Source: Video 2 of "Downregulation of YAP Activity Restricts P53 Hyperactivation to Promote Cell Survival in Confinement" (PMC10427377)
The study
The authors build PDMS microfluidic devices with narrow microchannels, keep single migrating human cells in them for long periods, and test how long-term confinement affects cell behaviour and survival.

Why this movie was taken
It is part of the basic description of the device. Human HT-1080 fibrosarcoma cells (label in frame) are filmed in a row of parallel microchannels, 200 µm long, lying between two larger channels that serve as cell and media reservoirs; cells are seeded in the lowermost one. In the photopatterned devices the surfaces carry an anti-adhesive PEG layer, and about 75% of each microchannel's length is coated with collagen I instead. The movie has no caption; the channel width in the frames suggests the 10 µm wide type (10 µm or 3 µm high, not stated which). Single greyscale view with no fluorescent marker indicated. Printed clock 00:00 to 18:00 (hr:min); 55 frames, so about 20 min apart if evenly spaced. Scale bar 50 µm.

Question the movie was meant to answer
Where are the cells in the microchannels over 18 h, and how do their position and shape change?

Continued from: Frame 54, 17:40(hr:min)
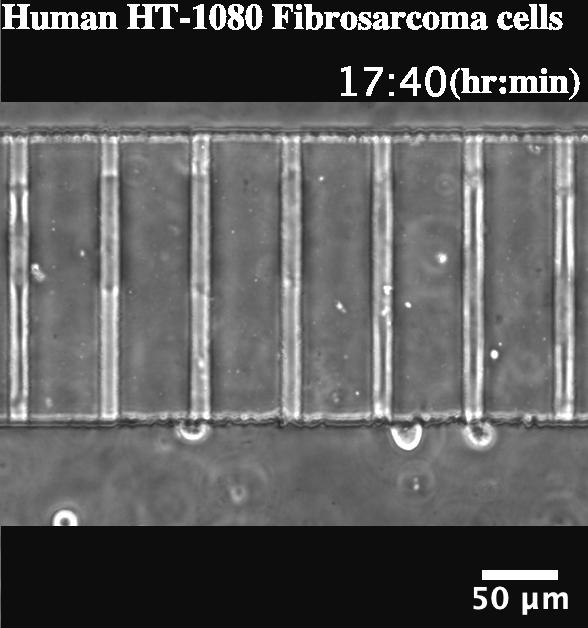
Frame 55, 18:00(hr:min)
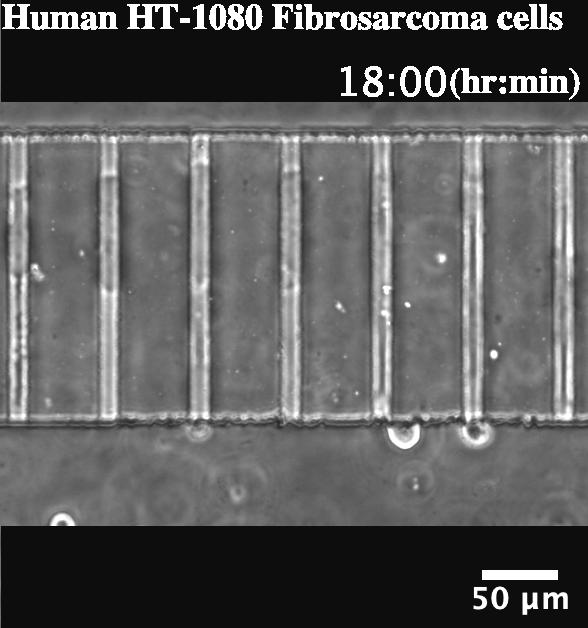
The reservoir cell goes on into the third channel. Its exposed part shrinks and dims within 20 min as thick material inside lengthens from about 55 to about 80 µm, so it is feeding its volume through the mouth behind an advancing front. That front now lies within about 10 µm of the resident's inner end. The resident restores a sharp far edge, about 20 µm from the exit, and lies some 5-8 µm closer to that exit than at 17:20, so the protrusion of 17:40 was mostly withdrawn. Pressure or contact from the newcomer could cause the shift, but its own movement would look the same.

The leftmost cell refills its far flank by about 25 µm while its centre barely moves, another phase of redistribution. Its seeding-side process becomes beaded, perhaps through cortical tension or blebbing. The sixth channel's far end fills slightly, and the seventh loses its distinct far border, suggesting spreading.

The second and fourth barely change. At 18 h, channel cells are still changing shape, and this movie has shown exit probing but no clear escape into the far reservoir.

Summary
HT-1080 cells in these channels probably move by integrin grip on collagen, actin-driven protrusion and actomyosin contraction, although no molecule is labelled. The walls leave one axis, so the two ends of each cell compete. The channels were already occupied at 00:00. Early on, the second and third cells moved toward the far reservoir (00:00-02:40), and the fourth released its rear abruptly by 01:20, as if stored tension broke its adhesions. The first cell probed the far exit about hourly from 01:20 to 06:20, and the fourth did so around 05:20 and 10:00, but each protrusion was withdrawn. The first cell then carried its body about 50 µm back to mid-channel by 09:00. At the sixth mouth, thick material withdrew from the channel (08:20-09:00), a sphere formed and probably divided by 09:40, and one daughter probably moved in by 10:00-11:00. Late on, the second, third and fourth cells became blunt and channel-filling (about 16:00), while others redistributed their contents within stretched bodies. A reservoir cell pushed into the third channel at 17:40-18:00. Reservoir cells otherwise alternated between rounding and spreading, consistent with poor grip on PEG.

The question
Mostly answered. Cells remained visible in the channels through 18:00, with no clear escape into the far reservoir. The first cell moved from the far end to mid-channel (compare 05:20 and 09:00), later keeping a seedingward process. The second to fourth moved into or stayed in the far half and ended there as compact bodies, about 65-77 µm long, with blunt inner ends (compare 00:00, 02:40 and 18:00). In the authors' companion movie, Supplemental Video 1, compact HT-1080 cells in channels of similar width are only about 20-30 µm long, so these channels are probably the 3 µm high type. The fifth to seventh channels stayed occupied along much of their length, apart from the sixth channel's far half around 09:00. The limits are that the residents' original entry was not filmed, end-to-end cells cannot be separated without labels, the division was seen only as shape, and the newcomer in the third channel had not fully entered by 18:00.

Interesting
1. The first cell's exit protrusions appeared six times, about hourly, until 06:20, each time with its inner end shortened. This could be polarity oscillation between competing ends, or repeated loss of grip outside. The cycling is clear, but the period is coarse at 20 min sampling. Faster imaging of a Rac or RhoA sensor, with the exit coated or uncoated, would separate these.

2. Several far edges settled about 25-30 µm from the exit by 16:00-17:00, which may mark the collagen border. I am moderately confident of the position, less of the cause, since some protrusions crossed it. Fluorescent collagen and shifted patterns would test it.

3. The sixth channel emptied of thick material as the cell at its mouth rounded, then refilled after the apparent division. A cell may have left confinement to divide, with a daughter re-entering, or two neighbours may have acted separately. I am fairly sure of the emptying and refilling, less of their ownership. Nuclear and membrane labels would decide, and would also show whether the thick parts elsewhere are nuclei.

